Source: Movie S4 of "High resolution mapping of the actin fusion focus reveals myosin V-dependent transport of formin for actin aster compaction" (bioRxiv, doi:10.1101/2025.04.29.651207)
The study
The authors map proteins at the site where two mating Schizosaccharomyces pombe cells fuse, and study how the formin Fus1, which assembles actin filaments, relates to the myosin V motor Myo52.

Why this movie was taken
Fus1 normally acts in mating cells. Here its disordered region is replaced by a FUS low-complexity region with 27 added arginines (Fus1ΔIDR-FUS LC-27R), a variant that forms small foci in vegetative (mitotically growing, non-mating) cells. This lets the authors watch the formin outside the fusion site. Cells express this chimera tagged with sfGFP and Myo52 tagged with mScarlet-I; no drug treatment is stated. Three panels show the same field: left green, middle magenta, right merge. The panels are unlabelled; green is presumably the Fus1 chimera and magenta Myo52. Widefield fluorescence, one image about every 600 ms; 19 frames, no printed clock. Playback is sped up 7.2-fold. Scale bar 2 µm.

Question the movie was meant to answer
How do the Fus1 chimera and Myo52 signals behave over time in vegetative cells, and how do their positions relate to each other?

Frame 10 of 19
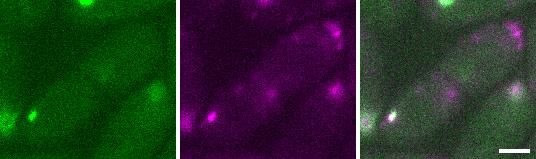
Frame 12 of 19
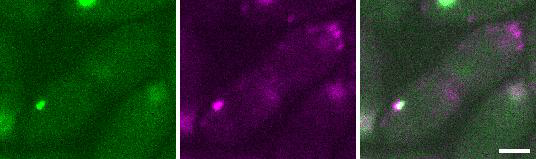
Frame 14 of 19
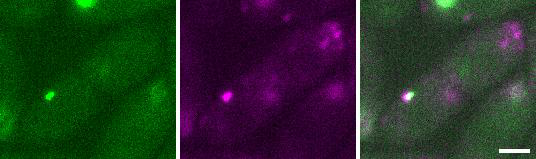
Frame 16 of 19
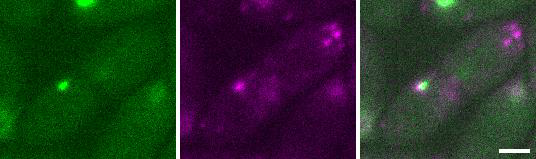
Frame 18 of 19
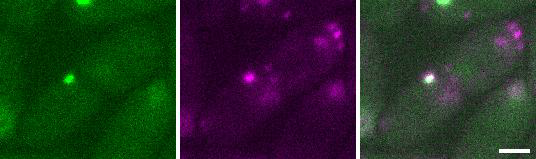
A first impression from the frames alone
Departure of the chimera focus leaves its pole almost without Myo52. Seen: before the run, nearly all bright Myo52 at this pole is in one compact cluster with the chimera. After the run, only faint spots remain there and no bright cluster reforms by the end. The sister's pole, without a distinct chimera focus, keeps several bright Myo52 dots throughout. Inference: the chimera focus may gather the pole's motors into one mobile body and carry them away, so it would compete with endogenous polarity and not simply mark it. This is one daughter pair and only a few seconds of observation.

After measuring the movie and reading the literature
Leaving formin clump takes pole's motors along
When an artificial formin clump travels away from one end of a yeast cell, almost all the motor protein seen there as bright dots goes too; this near-complete emptying was seen in 4 of 7 measured departures, and whether it disturbs cell polarity is untested.

What cannot be concluded comes first. No movie begins before the clump forms, so nobody has seen it gather a pole's motors; no vesicle marker or growth was measured for these runs, so competition with the cell's own polarity is untested; and there are no z-stacks.

The observation itself holds. In this daughter pair the left outer pole carries one compact body with both chimera and Myo52. Its dot signal is about 11,400-14,000 units in frames 1-9, with only 74-484 outside the body. After the body leaves, 64-405 remain (0.5-3%), while the sister pole stays near 25,000. A single sister dot copied into the bare pole would have added 1,900-5,900. Here the body keeps its Myo52 over its 3.6 um run. A neighbour blurs at about the same time, so a focal change may coincide, but the body stays sharp and the pole was already bare around it.

Across the main movie and five others I scored seven departures in six cells. Four fall to 3% or less (main, S7 upper cell, S9, S5 right-most panel); the S5 pole later returns to 21%. Three end at 11-15% (both poles of the first S10 cell, and S8 right). Five of five poles whose focus stayed put keep 56-103%, so the loss goes with departure and not merely with time.

Several measurements went against a simple reading. The moving focus keeps its full load in only one of seven departures; in the others it loses about 30% or more, and in S5 and S8 it fades strongly, so shedding, bleaching or loss of focus also contribute. Nor is the residue just what lay outside the focus: at the S10 bottom pole that outside signal itself fell fourfold.

So "carries motors away" is supported for this cell and consistent with three others. It follows from the authors' own evidence that Myo52 moves these foci along actin. The missing recovery in about 5 s means little, since vesicle runs number about seven per cell per minute.

Fig. 5A shows this cell without its sister's outer pole and without measuring what is left behind; Fig. 5D-G do not address it. The 2022 paper already proposed that mitotic Fus1 foci trap Myo52 and that a Fus1 fragment interferes with polarity. What remains new is a small, uneven measurement of polar clearing. The useful next step is minutes-long z-imaging of Myo52 with Ypt3 before a focus forms and after it leaves, with growth compared against poles that never had one.

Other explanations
1. The pole was poor in other Myo52 for its own reasons (cell cycle, dominant sister pole): about 35%, as the cause of the emptiness around the focus; compatible with transport. For: the focus holds only half the sister's signal. Not testable here.
2. Remaining motors lie out of focus: about 15-20%. For: neighbours blur or dim. Against: focus sharp, pole already bare around it beforehand.
3. What stays equals what was outside the focus: weak, and I no longer claim it. Outside signal at start versus end residue: S10 bottom 47% then 11%, S8 41% then 14%, S10 top 16% then 15%, S7 13% then 0, S9 about 10-16% then 0. The S9 outside signal is mostly halo (1% at a wider mask) and S7's falls to 7%. The S10 bottom outside signal itself fell fourfold, against the idea.
4. Myo52 is shed from the focus instead of being carried: 5% in the main movie; likely a part in S5 and S8, where the focus fades, and in the S7 lower-left cell, where Myo52 dots run on (Fig. 5D).
5. Lack of recovery reflects a short window: 90%. Ypt3 runs occur about 7 per cell per minute, predicting roughly 0.3 arrivals per pole in 5 s. S7 and S9 stay at zero for about 8-9 s, also short.
6. Bleaching or noise: under 3%.
7. Competition with endogenous polarity: untested; about 20%.

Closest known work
PMC9671092 (opened; Curr Biol 2022). Same: Fus1 in mitotic cells forms a focus preferring one pole or the division site and recruiting Myo52; the authors propose it "may trap the motor protein (and likely associated vesicles)". A Fus1 N-terminal fragment makes cells monopolar for Myo52, actin and Cdc42-GTP, read as interference with polarity. It also recounts that in acp2 deletion cells Fus1 on actin patches diverts Myo52 and vesicles from the fusion focus. Differs: in the passages read, no mobile focus is followed off a pole and the residue is not measured. What is left as new is only that count and measurement: 4 of 7 departures. PMC3386988 and PMC5409535 were seen as search openings only. Source preprint 10.1101/2025.04.29.651207 (opened) gives the transport mechanism.

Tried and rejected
Bleaching, splicing and noise (rejected). Focal change (present in neighbours, cannot alone explain the loss). Gathering during the run (not seen in the main movie). Departure always clears the pole (rejected: 3 of 7 leave 11-15%). Focus always keeps its load (rejected: 1 of 7). Residue equals prior outside signal (weak, dropped). My earlier wording that S10 and S8 poles simply "keep" Myo52 was too strong: they also lose 85-89%. The S7 lower-left focus was not scored (neighbour signal enters the box; it falls from 43,612 to 1,377 while the focus blurs and itself fades from 30,906 to 1,873). Other S5, S8 and S10 panels were not scored as departures (static, slow or no clear pole). S5 late frames are held stills.

